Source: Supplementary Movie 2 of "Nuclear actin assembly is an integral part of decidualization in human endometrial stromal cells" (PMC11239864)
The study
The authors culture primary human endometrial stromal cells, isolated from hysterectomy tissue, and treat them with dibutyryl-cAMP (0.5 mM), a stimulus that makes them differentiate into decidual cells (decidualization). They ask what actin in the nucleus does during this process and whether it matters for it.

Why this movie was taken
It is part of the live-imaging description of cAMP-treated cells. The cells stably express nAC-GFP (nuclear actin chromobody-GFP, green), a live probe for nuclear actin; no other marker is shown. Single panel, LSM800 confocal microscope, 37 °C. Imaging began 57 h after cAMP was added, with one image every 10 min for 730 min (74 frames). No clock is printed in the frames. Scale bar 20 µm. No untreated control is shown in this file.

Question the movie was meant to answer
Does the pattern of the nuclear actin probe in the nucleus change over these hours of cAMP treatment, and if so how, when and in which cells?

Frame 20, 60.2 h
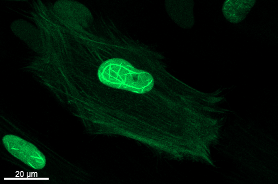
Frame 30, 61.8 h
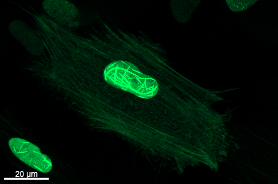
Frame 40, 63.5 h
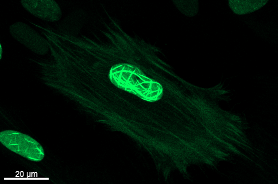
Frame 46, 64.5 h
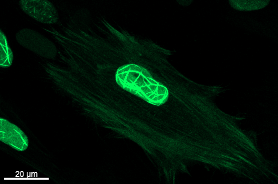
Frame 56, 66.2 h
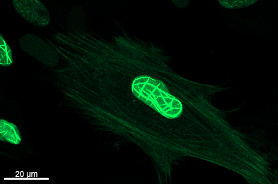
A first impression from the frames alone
A fine nuclear actin network coarsens into a few thick bundles while the gaps darken. Seen: many thin strands over a bright diffuse background (59.3-60.2 h) become crowded bundles (63.5 h), then fewer, straighter, thicker struts with darker gaps (65.3-66.2 h), persisting to the end. Known: serum-induced nuclear filaments in fibroblasts usually last minutes. Inference: this looks like merging or zippering of filaments by crosslinkers, with diffuse actin or probe drawn onto polymer, giving a stable structure in an interphase nucleus. Probe stabilization and focus remain alternatives.

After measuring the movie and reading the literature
Nuclear actin strands multiply and brighten, not coarsen
In the central nucleus of one uterine cell treated to differentiate, bright actin strands become more numerous and brighter over about four hours while the space between them dims, but they do not clearly collapse into fewer, thicker cables.

Endometrial stromal cells pushed towards decidual fate assemble actin in the nucleus. The first reader saw a fine network coarsen into a few thick struts with darkening gaps, and inferred zippering by crosslinkers. The rise in strand signal and the dimming are real; the coarsening is not established, and zippering is not supported as the main process.

The evidence against coarsening comes first. The network starts sparse. Ridge length, junctions and meshes rise to about 63 h and end above their starting values. Counting strands in 18 cross-sections gives 2.8 at the start, 3.8 at 61-63.5 h and 3.9 at the end; another normalisation shows slight easing. Apparent width grows, but the display clips, and a clip-aware fit ends near 0.8 um, close to the pixel limit. The band that looked most like merging at 63.5 h re-opens into three strands by frames 49-57, so that crowding was packing or overlap. One pair, at frames 53-57, does converge and stay joined.

What is confirmed in this nucleus is assembly. The clipped-bright fraction rises fivefold, fitted strand amplitude about doubles, and gaps dim by about 20% after 60 h while cytoplasm loses about 5%. Both nuclei measured in Movie 1 do the same from a strand-free start. Those two lose some strands after their peak, mainly by fading. After frame 56 the pattern is stable for about 3 h.

The cause is untested. Diffuse actin or probe moving onto polymer is the simplest reading, and the paper's doubled nuclear actin and reduced XPO6 fit greater supply. But mean nuclear signal rises during assembly in Movie 1, and the diffuse signal does not recover during disassembly in Movie 3, where focus is changing. Simple redistribution is therefore not proved. Nor is a crosslinker: in overexpressed nuclear actin bundles three candidates were not enriched. The authors did not see the probe's network with phalloidin, and Supplementary Fig. 3 shows mainly puncta. The probe without cAMP gives few or no strands, so it is not sufficient, but it may shape the cables.

The main point is already in the source paper: the movie is titled for thick filament formation, and the Discussion cites it for thickness and reports stability over days. Stable nuclear bundles after excess monomer supply are known in oocytes. What is left is a strand-level description from three nuclei, of modest interest.

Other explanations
1. Zippering of many filaments as the main process. For: one lasting convergence (fr 53-57); ridge length and junctions ease after fr 40. Against: strands end more numerous than they began; 18-column count does not fall; biggest crowd re-opens; in Movie 1 loss is mainly fading. About 8%.
2. Display clipping inflates thickness. For: green clips at 254 and clipped area quintuples; clip-aware late width 0.79 um. Against: cannot create new strands or dim gaps. About 70% that it contributes to 'thicker'.
3. Squeezing, tilt or projection. For: crowding coincides with the narrowest nucleus. Against: minor axis explains little of bright fraction over fr 28-74 (r = -0.33). About 50% for the transient crowding; unlikely for the lasting gain. The slice or projection mode of the movie is not stated.
4. Bleaching. For: cytoplasm and dim nuclei fall early. Against: references are -10% to about +5% after fr 19 while gaps fall 20% and strands brighten. Partial only.
5. Probe stabilises or bundles actin. For: the authors did not see the nAC-GFP network with phalloidin; Supp Fig 3 shows mainly puncta and short pieces. This meets part of the reader's own refutation condition. Against: same probe without cAMP gives few or no strands (Fig. 1c, e), and the probe left nuclear (untreated cells) and cytoplasmic (cAMP-treated cells) actin amounts unchanged (a check legend). About 35% that cable appearance depends on the probe.
6. A dark spot crossing the nucleus at fr 13-55 lowers local minima; the gap median stays low after it leaves.

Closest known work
PMC11239864 (source; opened): same movie; states formation of thick, long-lived filaments. Left over: strand counts, gap intensity, and that the crowding re-opens.
Nearest independent paper opened: PMC8977058 (passages): excess monomer transfer into mouse oocyte nuclei gives stable nuclear F-actin bundles, live chromobody imaging. Same supply logic; different cell, no strand-by-strand history in the passages read.
PMC12727941 (passages; later than the source): nuclear actin chromobody time-lapse in ferroptosis, long-lived bundles of varying thickness; dying tumour cells.
PMC4110419 (passages): overexpressed NLS-actin forms 50-100 nm phalloidin-positive bundles; alpha-actinin, filamin and spectrin not preferentially co-localised.
PMC4577826, PMC5053997: search abstracts only. The alpha-actinin-4 postmitotic paper was searched for and not found, so not compared.

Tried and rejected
Other colour channels as an unclipped copy: no independent unclipped signal. Pre-existence of late strands at fr 15-20: 0.58-0.63 against a 0.48 flip null, too weak. Flip nulls for the correlation: not shift-searched, replaced by the early-frame baseline. Nuclear width as driver of bright fraction: r = -0.33. Clip-aware fits at fr 1-6 and in strand-free nuclei: unreliable. Diffuse recovery in Movie 3: confounded. Upper-left dim nucleus before fr 49: not tracked. The lower-left nucleus also dims (25th percentile 159 to 123, fr 1-42) but enters and leaves the frame, so not counted. My first draft called in-place thickening part of the main explanation and gave zippering 15%; the extra column count lowered both.

